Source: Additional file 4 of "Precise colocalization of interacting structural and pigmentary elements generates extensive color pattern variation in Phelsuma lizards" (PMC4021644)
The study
The authors combine histology, electron microscopy, pigment chemistry, optical measurements and modelling to ask how pigments and structural colour contribute to skin colour in five Phelsuma species. In lizards, iridophores hold transparent guanine nanocrystals that can produce colour by light interference; other skin cells hold yellow, red or dark (melanin) pigment.

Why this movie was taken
It is a test of the structural part of skin colour by osmotic change. A piece of green skin from Phelsuma grandis (individual 2), with its yellow pigments removed beforehand (the paper used NH4OH for pigment extraction), is dehydrated in air and rehydrated. Single view, real colour, no fluorescent markers; colour CCD camera on a stereo microscope. A title card is overlaid at the start. Playback is accelerated 16 times; there is no clock or scale bar in the frames shown, and the real duration is not stated. No cell types are labelled.

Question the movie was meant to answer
Does the colour of the depigmented skin depend on its hydration, and if it changes, how, where and is the change reversible?

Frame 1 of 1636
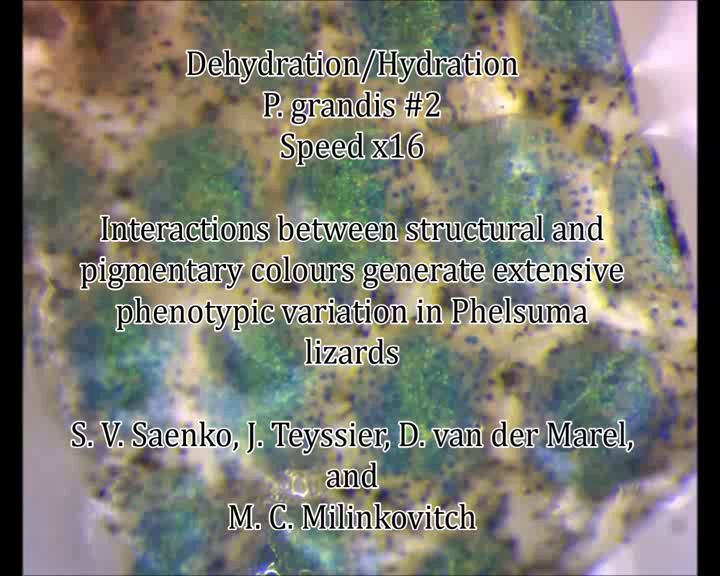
This is excised, chemically treated skin, so any colour change should come from passive water movement rather than a living cell response. Each rounded scale carries iridophores, whose stacked guanine nanocrystals alternate with cytoplasm. The high-index crystals and watery gaps reflect a band of wavelengths by interference, and the band's position depends on crystal thickness and spacing. In intact green Phelsuma skin, yellow pigment cells above filter out the shorter wavelengths, while melanin below absorbs transmitted light and keeps the hue saturated. With the yellow filter extracted, drying can test the reflector more directly: if water loss draws the crystals closer, reflection should shift toward blue, and rehydration should reverse it. A change in pigment alone would not predict this reversible shift.

At the start, the scales still reflect green to blue-green, with fine glittering points that fit many small reflectors of slightly different spacing or tilt. The skin between scales is pale and tan, so it probably has few iridophores there. Dark specks scattered over both regions are probably melanin-containing cells, which evidently survived extraction. The skin is presumably still hydrated. Some scales already look bluer at their margins, so spacing, viewing angle or residual yellow pigment may vary locally; one frame cannot separate these.

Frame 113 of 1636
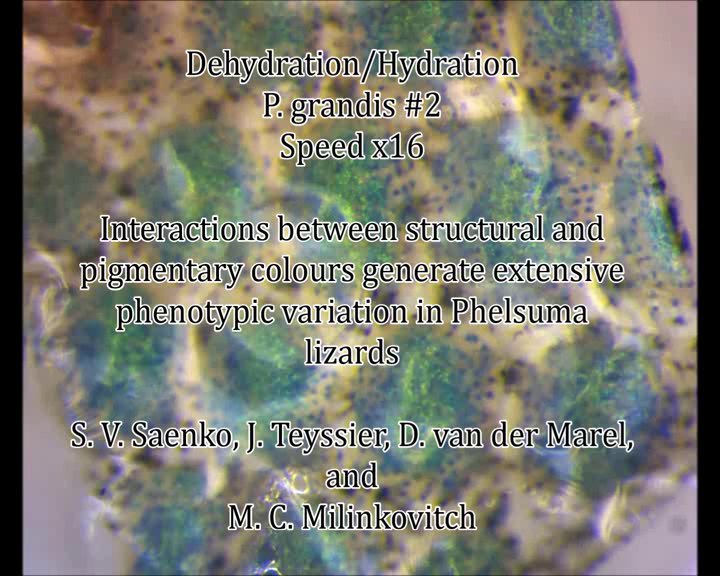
The skin is probably losing its surface water first, while the iridophores inside the scales remain hydrated. Pale, curved edges appear over several scales and sharpen late in the interval, following the rounded scale tops, as expected if a thinning water film retreats around each dome and leaves menisci. Glare beside the cut edge also fades, and pale folds stand out along the margins. Lifting or wrinkling of the outer keratin layer, perhaps loosened by the extraction, could give similar edges, and the title card hides part of the tissue.

The scales have not turned blue: their centres still reflect green, and the brighter green near the new edges is probably a surface lighting effect. The crystal spacing has therefore probably changed little. This order makes sense, because free surface water can evaporate before the water between guanine crystals, which must leave through the keratinised epidermis or the cut edges. The dark, probably melanin-containing specks keep their positions, so pigment movement is not evident.

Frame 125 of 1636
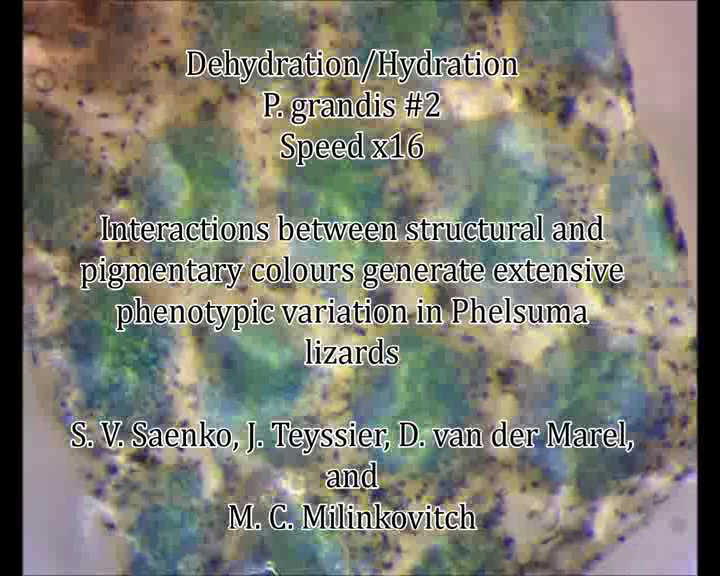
The iridophores show no convincing response over this short interval: the scale centres still reflect green to blue-green, with bluer flanks much as before. Their glittering points disappear abruptly across the whole skin, but image compression blurs fine detail at that moment, so this does not show that individual reflectors lost their crystal order or went dark. The slightly less yellow-green look of some centres is untrustworthy for the same reason.

The surface film keeps moving through the blur. The pale edge over an interior scale stays and brightens slightly, while a pale haze begins to spread over the inner flank of the scale beside the long cut edge. A boundary that advances steadily over one dome and lingers on another fits a thinning water film better than fixed folds of keratin, although air creeping under loosened keratin could look similar. Water between the guanine crystals has apparently not yet fallen enough to shift the reflected band. The larger melanin-like specks stay in place.

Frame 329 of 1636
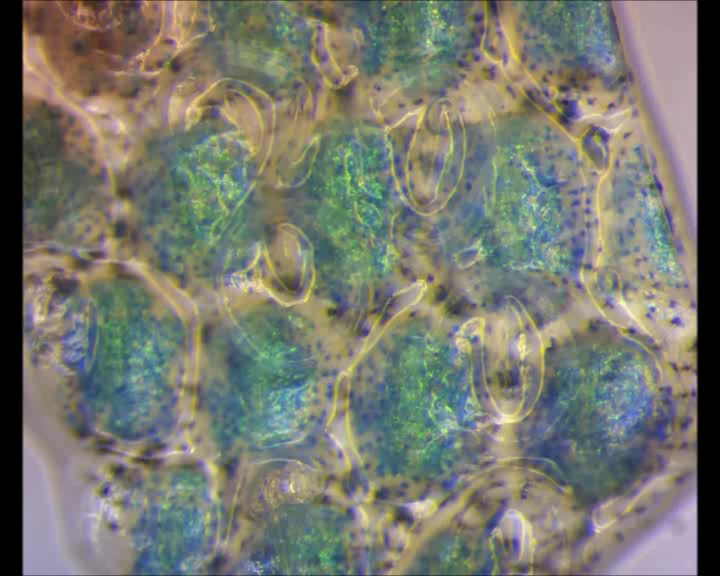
The skin is shedding its free water scale by scale. Around one central scale, a closed edge spreads from the dome top to the scale margin, then breaks up and joins lines in the surrounding grooves. Similar edges move over neighbouring scales and settle as loops and strands in the skin between them. These edges sweep past melanin-like specks that stay put, which favours a retreating water meniscus over a fixed keratin fold. The domes probably dry first, with capillarity holding water in the grooves, though air spreading beneath loosened keratin could look similar.

The iridophores glitter again, so their crystal order was not lost earlier. Most scale centres still reflect green, but blue patches become more distinct on some flanks and on scales near the cut margins. This may be the first tightening of the crystal spacing where water leaves fastest, but changing surface refraction could contribute. A tissue-wide shift has not yet occurred.

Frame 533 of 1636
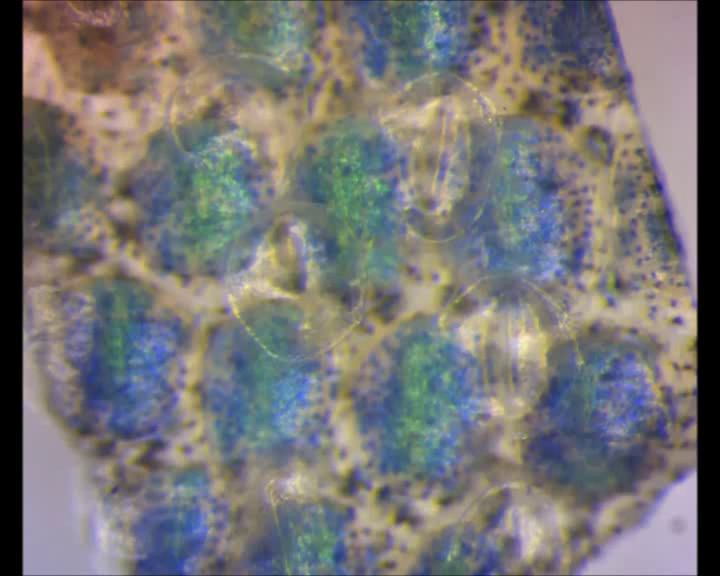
The iridophores are now shifting their reflection toward blue, probably because water is leaving the gaps between their guanine crystals. The surface menisci fade first, and the blue then keeps spreading, so surface refraction becomes a weaker explanation for the flank patches. Scales near the cut margins lead: one beside the long cut edge stays blue-green for most of the interval, then turns largely blue near its end, while interior scales keep green centres with widening blue flanks. This pattern fits water escaping through cut edges, though scale curvature and tilt could also make flanks bluer. From green to blue, a simple multilayer would need its gaps to narrow by only roughly 20 nm.

The partial scale at the cut edge turns bluer, then loses most of its glitter. Its band may have moved toward violet or UV, or its crystals may have tilted or become disordered. The melanin-like specks stay in place, so pigment movement does not explain the shift. Rounded, translucent outlines forming between scales may be trapped fluid or lifting keratin.

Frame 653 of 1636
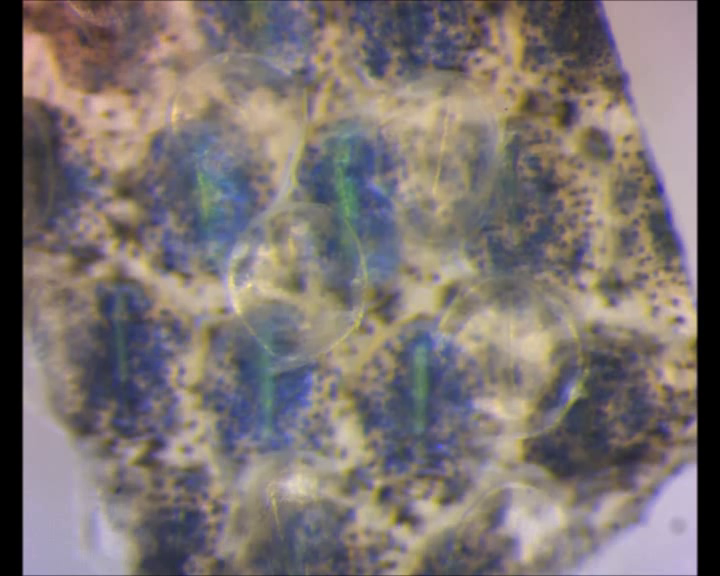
The iridophores are losing their green reflection across the tissue as drying reaches the interior. Blue replaces green from the flanks inward, leaving narrow green midline streaks, while scales near the cut edges, already blue, dim until their dark specks and tan background dominate. The tan skin between scales stays bright, so camera exposure does not explain this. Blue followed by dimming in scale after scale fits crystal gaps narrowing until the band moves toward violet and UV, where the camera sees little. Lost crystal order or weaker index contrast could add to the dimming. The specks stay put and are probably unmasked melanin, not spreading pigment.

The crests may keep water longest, but the streaks are straight and parallel across scales, so lighting geometry or a surface reflection probably contributes.

The translucent outlines become rounder as their pleats smooth, which favours keratin blistering off the tissue over free droplets.

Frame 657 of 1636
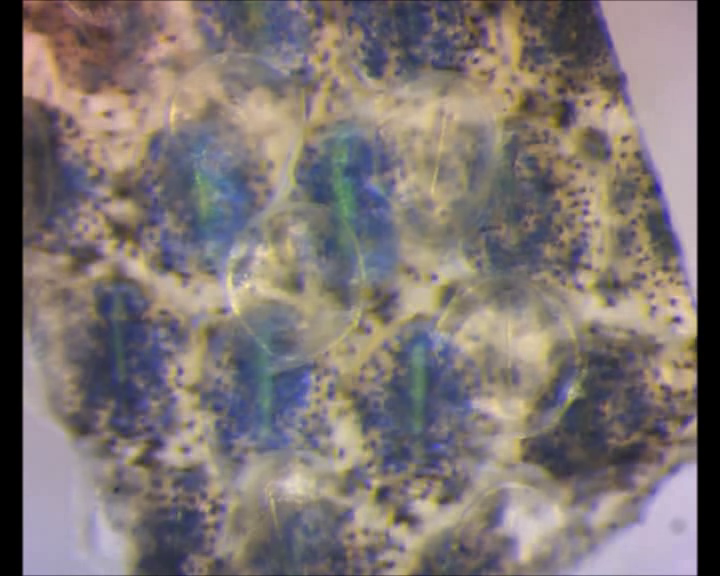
The iridophores show no further measurable shift over this very short interval. Blue flanks, narrow green midline streaks and dimmed scales near the cut edges all persist. Water loss from the crystal gaps probably continues, but too slowly to move the reflected band visibly in so few frames, consistent with a gradual change in spacing rather than an abrupt collapse of crystal order.

The skin itself moves slightly: the long cut edge and nearby specks shift a little toward the interior, and the scales at the opposite side move less in the same direction. This could be dermal collagen contracting or the piece curling as it dries, but a small slide of the sample is also possible. Specks near the cut edge look crisper, which may reflect focus or compression, so it is not evidence of pigment spreading. The green streaks travel with their scales, but the movement is too small to separate a tissue feature from a surface reflection.

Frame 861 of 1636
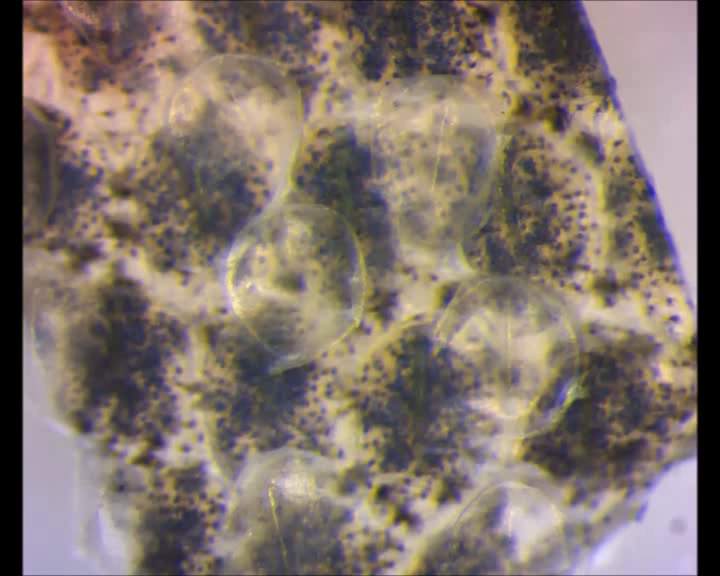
The iridophores have now lost almost all their visible reflection, including those in the interior scales, which have caught up with the scales near the cut edges. Blue fades quickly over roughly the first half of the interval and the last traces more slowly, as expected when drying nears completion. Dense specks, probably melanin-containing cells, now dominate each scale; they were largely masked by reflected light and show no clear spreading. The skin between scales stays bright, so the darkening belongs to the reflectors.

The simplest reading is that the gaps between crystals have narrowed until the band lies in the violet or UV. However, the green midline streaks mostly dim without first turning blue, so local loss of reflectivity, through disorder or tilt, probably contributes. Since these streaks fade while glare on the keratin blisters persists, a surface reflection alone now explains them poorly.

The long cut edge creeps further inward, consistent with shrinkage or curling. Rehydration must show whether crystal order survived.

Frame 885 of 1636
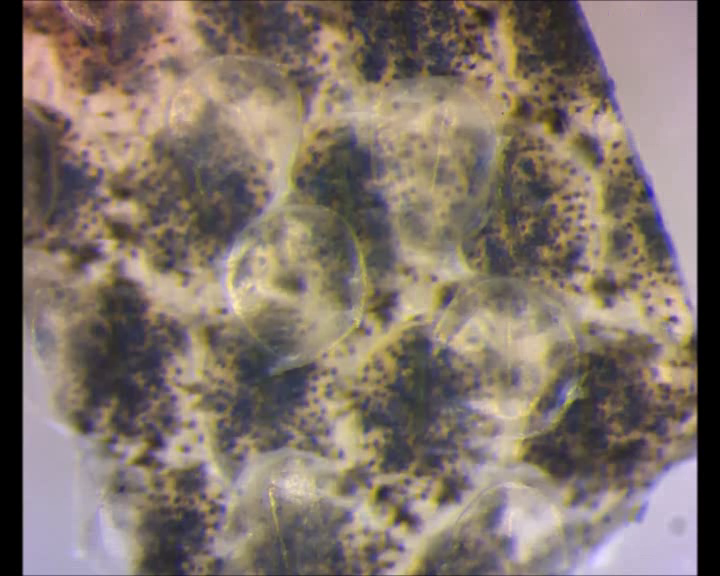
The iridophores have settled into their dried, non-reflecting state, with no clear further colour shift over this short interval. Scale centres remain dark, and only faint green midline traces persist. Most of the visible shift is therefore over, although a slow shift within violet or UV would be invisible to this camera. No blue or green returns, so there is no sign of rehydration yet. The plateau does not distinguish closely packed but ordered crystals from disordered ones.

Drying is probably not complete, because the long cut edge still creeps inward about as fast as in the preceding stretch, as expected if the dermis is still shrinking or curling. The colour plateau thus says more about what the camera can see than about the end of water loss.

The melanin-like specks keep their relative positions and size, which supports unmasking rather than pigment spreading. The blue line along the cut edge is probably lens colour fringing, since yellow borders lie opposite blue ones on many structures, so it should not be read as surviving iridophore reflection. The keratin blisters hold their shape.

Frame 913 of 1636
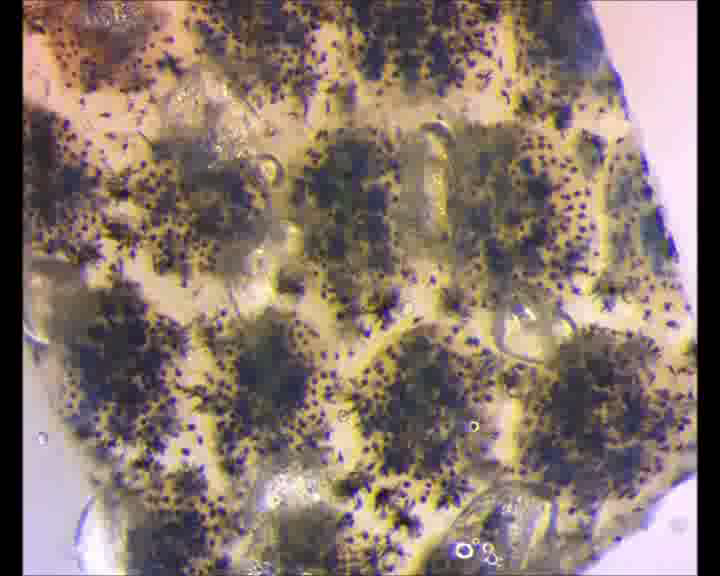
Rehydration has begun: liquid reaches the skin as an out-of-focus tool, probably a dropper, passes over it, and it passes again late in the interval. The surface wets almost at once. The keratin blisters' large outlines vanish, leaving small, sharp-rimmed bubbles and pockets of probably trapped air. Water probably matches keratin's refractive index better than air does, making the lifted sheets nearly invisible, though some may also have collapsed or been washed off.

The melanin-containing cells now show crisp, branched outlines, because wetting reduces surface scatter; they did not spread their pigment, since the change is abrupt and they keep their positions.

The iridophores mostly remain dark, so surface wetting alone does not restore their reflection; water must first re-enter the crystal gaps. The first recovery is probably at the long cut edge, where a blue-green patch appears in the partial scale, wider than lens fringing, and the scale at the edge's upper end turns dull blue. These scales also dimmed early, which fits easy water exchange through the cut. The upper part of that edge already begins to move outward, so the tissue is probably swelling or uncurling.

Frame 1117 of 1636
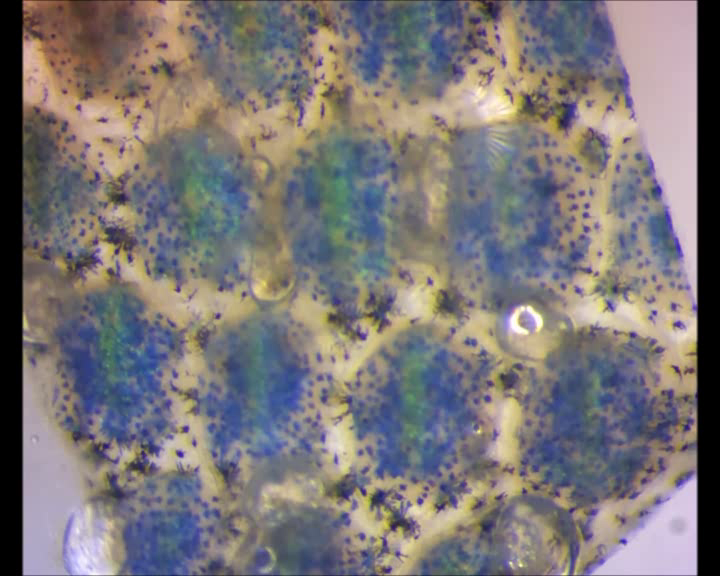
The iridophores are recovering their reflection as water re-enters the crystal gaps. Scales near the cut margins turn blue first, confirming the earlier hint at the edge, and interior scales follow. In the slower interior scales, blue precedes green: one left-hand scale is dark, then blue, then blue-green at its centre. This reverses the drying sequence, so the crystals apparently kept enough order for their gaps to widen again; permanent disorder is now unlikely, though reversible tilting could contribute.

The green midline streaks return in nearly the same places, favouring a fixed difference in scale tilt or crystal spacing, although fixed lighting could also contribute. Scales beside trapped air pockets lag, and one remains mostly dark, probably because air blocks water entry or obscures reflection. The reddish corner scale stays brown, perhaps from red pigment or few suitable reflectors.

The melanin-like specks keep their pattern and are partly masked again. The piece spreads as it colours: the upper part of the long cut edge moves outward while the opposite side moves the other way, and nearly all of this is done by about frame 1030, before green has returned in most scales. Swelling or uncurling of the whole piece therefore runs ahead of the recovery inside the reflectors. Recovery is still incomplete, since most flanks remain blue.

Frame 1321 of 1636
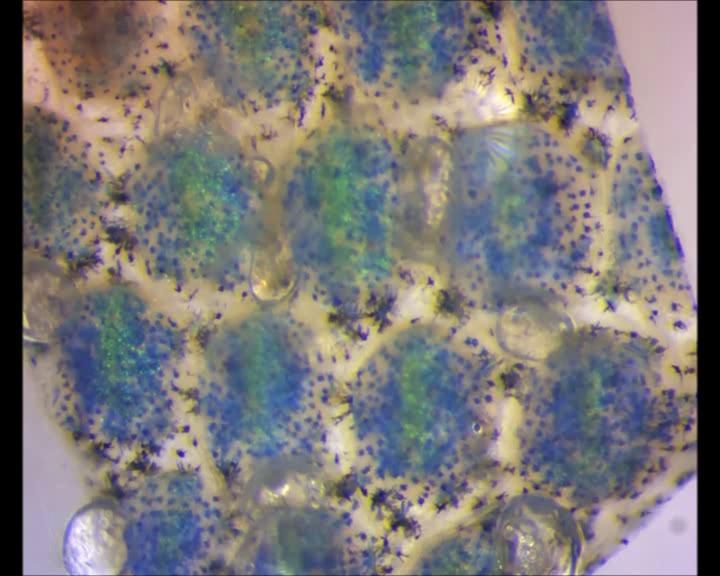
The iridophores keep shifting back toward green, but much more slowly than in the previous interval, as expected if the water gradient driving re-entry into the crystal gaps is running down. The green midlines broaden and brighten gradually, most clearly in the left and central interior scales, while many flanks stay blue. Green glitter spreads around the midlines, which fits individual reflectors passing into the green at different times, though image sharpness affects such fine points.

The lagging scale beside the air pockets near the lower margin turns from mostly dark to blue with a greenish centre. A small bubble rim over it disappears during the interval, and bright ring glare in another pocket also vanishes abruptly, so some trapped air has probably escaped or been replaced by water. This supports air as the cause of the delay, by blocking either water or the view.

The melanin-like specks and cut edges hold position, so the colour change needs neither pigment movement nor further visible swelling. Recovery remains partial.

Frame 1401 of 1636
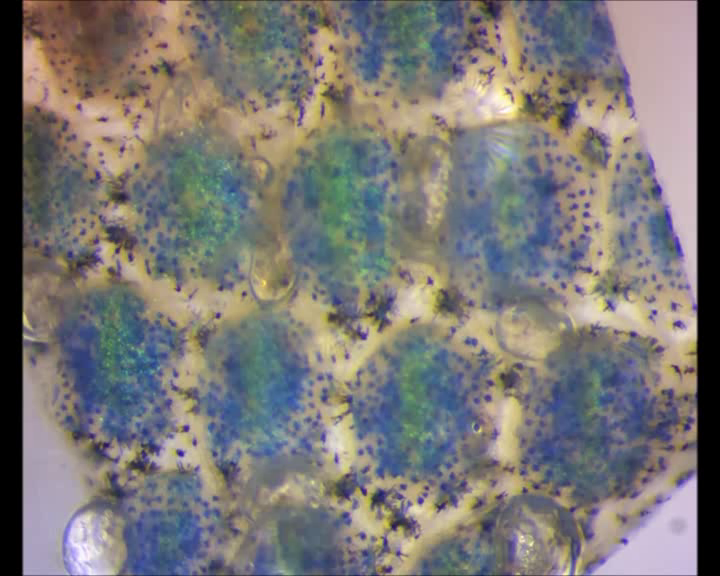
The iridophores have nearly stopped shifting. Green midlines and blue flanks persist in almost every scale, with at most a slight gain in green in the lower interior scales that barely exceeds the frame-to-frame change in sharpness. Water entry into the crystal gaps has therefore probably slowed close to a local balance, although a slow drift could continue unseen.

The slowing while the flanks remain bluer than at the start leaves the recovery incomplete so far. Some gaps may still be under-hydrated or slightly deformed by drying. Scale curvature, which made some margins blue even before drying, and changed refraction under the new liquid layer may also contribute.

Glare weakens slightly in the teardrop-shaped pocket and in one near the lower margin, perhaps because trapped air is slowly dissolving or shifting, but both pockets persist. The melanin-like specks and cut edges stay in place, and the reddish corner scale remains brown.

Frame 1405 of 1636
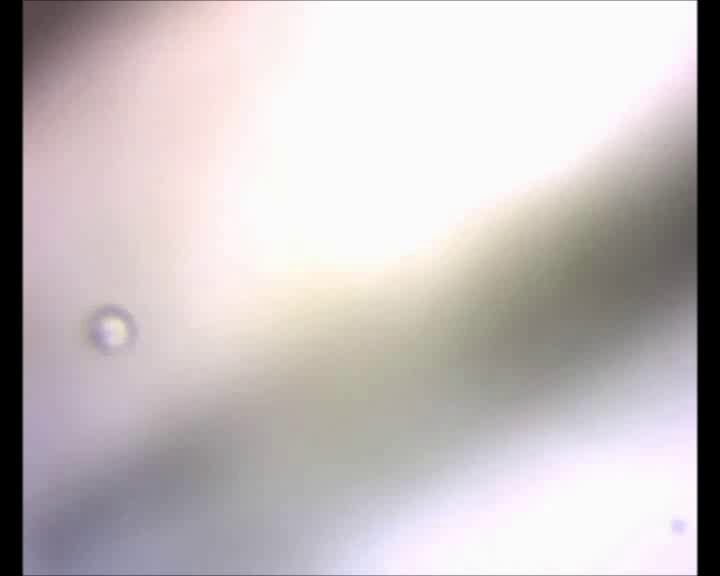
The iridophores cannot be read at this moment, because a large out-of-focus object covers the field and no scale or melanin-like speck remains visible. The loss of green and blue is therefore an obstruction, not a second collapse of reflection: it is abrupt and hides the pigmented specks and cut edges as well, whereas drying dimmed the reflectors gradually and left those structures in view.

The experimenter is probably intervening again, perhaps adding liquid with the dropper or clearing trapped air, since the object's bright area and dark slanting band resemble the first passage at the start of rehydration. One small ring, probably a bubble or droplet, stays sharp where a scale should lie, so the skin may also have been pushed aside. No liquid can be seen reaching the tissue.

If more water is supplied, flanks that stayed blue because their crystal gaps were under-hydrated should turn greener. If they stay blue, scale curvature or lasting deformation becomes more likely. Any sudden colour change with movement of the skin could instead reflect a new viewing angle.

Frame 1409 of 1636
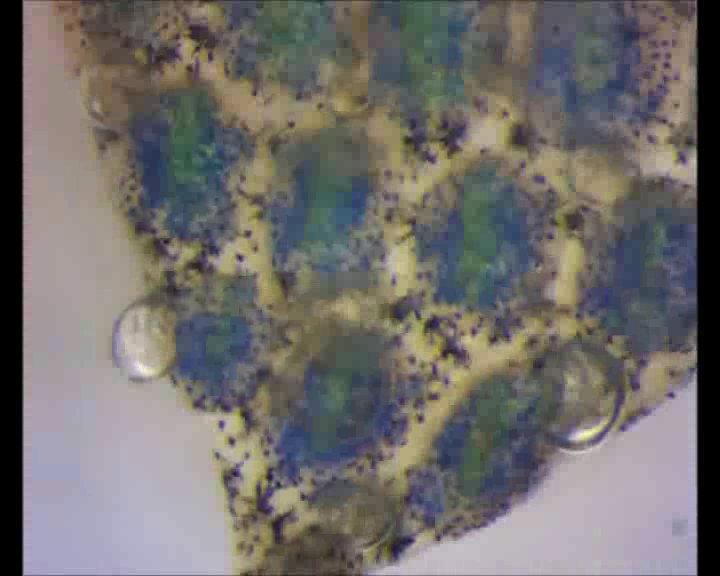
The iridophores have kept their partly recovered state through the intervention. As the object clears, each recognisable scale still has its green midline and blue flanks, confirming that the loss of colour was only obstruction. The duller, patchier hues are not evidence of new water loss, because compression has not yet restored fine detail and the tissue now lies elsewhere under the light.

The event of this interval is mechanical: the piece has been pushed by more than a scale length and turned by about 6 degrees. Its left and lower cut margins are now in view, while the corner at the end of the long cut edge has left it. The scales kept their spacing, so the skin moved as one sheet without stretching.

The flanks have not turned visibly greener, but this does not test whether they were under-hydrated, because earlier recovery was gradual and water probably needs longer to cross the tissue.

Air probably still touches the skin. The rounded bubble beside the partial scale at the left margin and the pocket at the lower margin moved with the tissue, so they are attached to it rather than newly formed. The partial scale remains blue beside its bubble, so local air could still slow its water uptake.

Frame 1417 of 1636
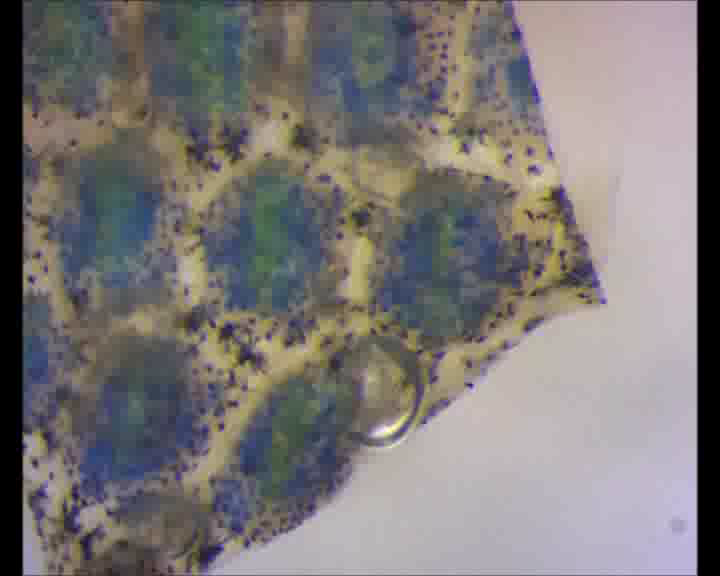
The iridophores show no real colour change. The experimenter has abruptly slid the skin sideways and turned it back by about 4 degrees, bringing the long cut edge and its pointed lower corner into view. Scales, melanin-like specks and the air bubble at the lower margin move together as one sheet. The brief greying of the scales is compression blur during the jump.

The move is a useful control: each green midline stays on its scale with its blue flanks. This argues against a pattern of light fixed to the microscope field, although a distant lamp combined with scale curvature could still favour the crests, since the piece turned only a little.

The corner scale, which has been followed since the start, is still mostly blue with a faint green centre. Before drying its centre was blue-green with a bluer outer flank, and it lies between two cut margins, where blue returned early. If blue meant only slow rehydration, this scale should now be among the greenest. Its blueness therefore hints at lasting deformation of the crystal gaps, perhaps because drying was harshest there, acting on a reflector that was already somewhat bluer.

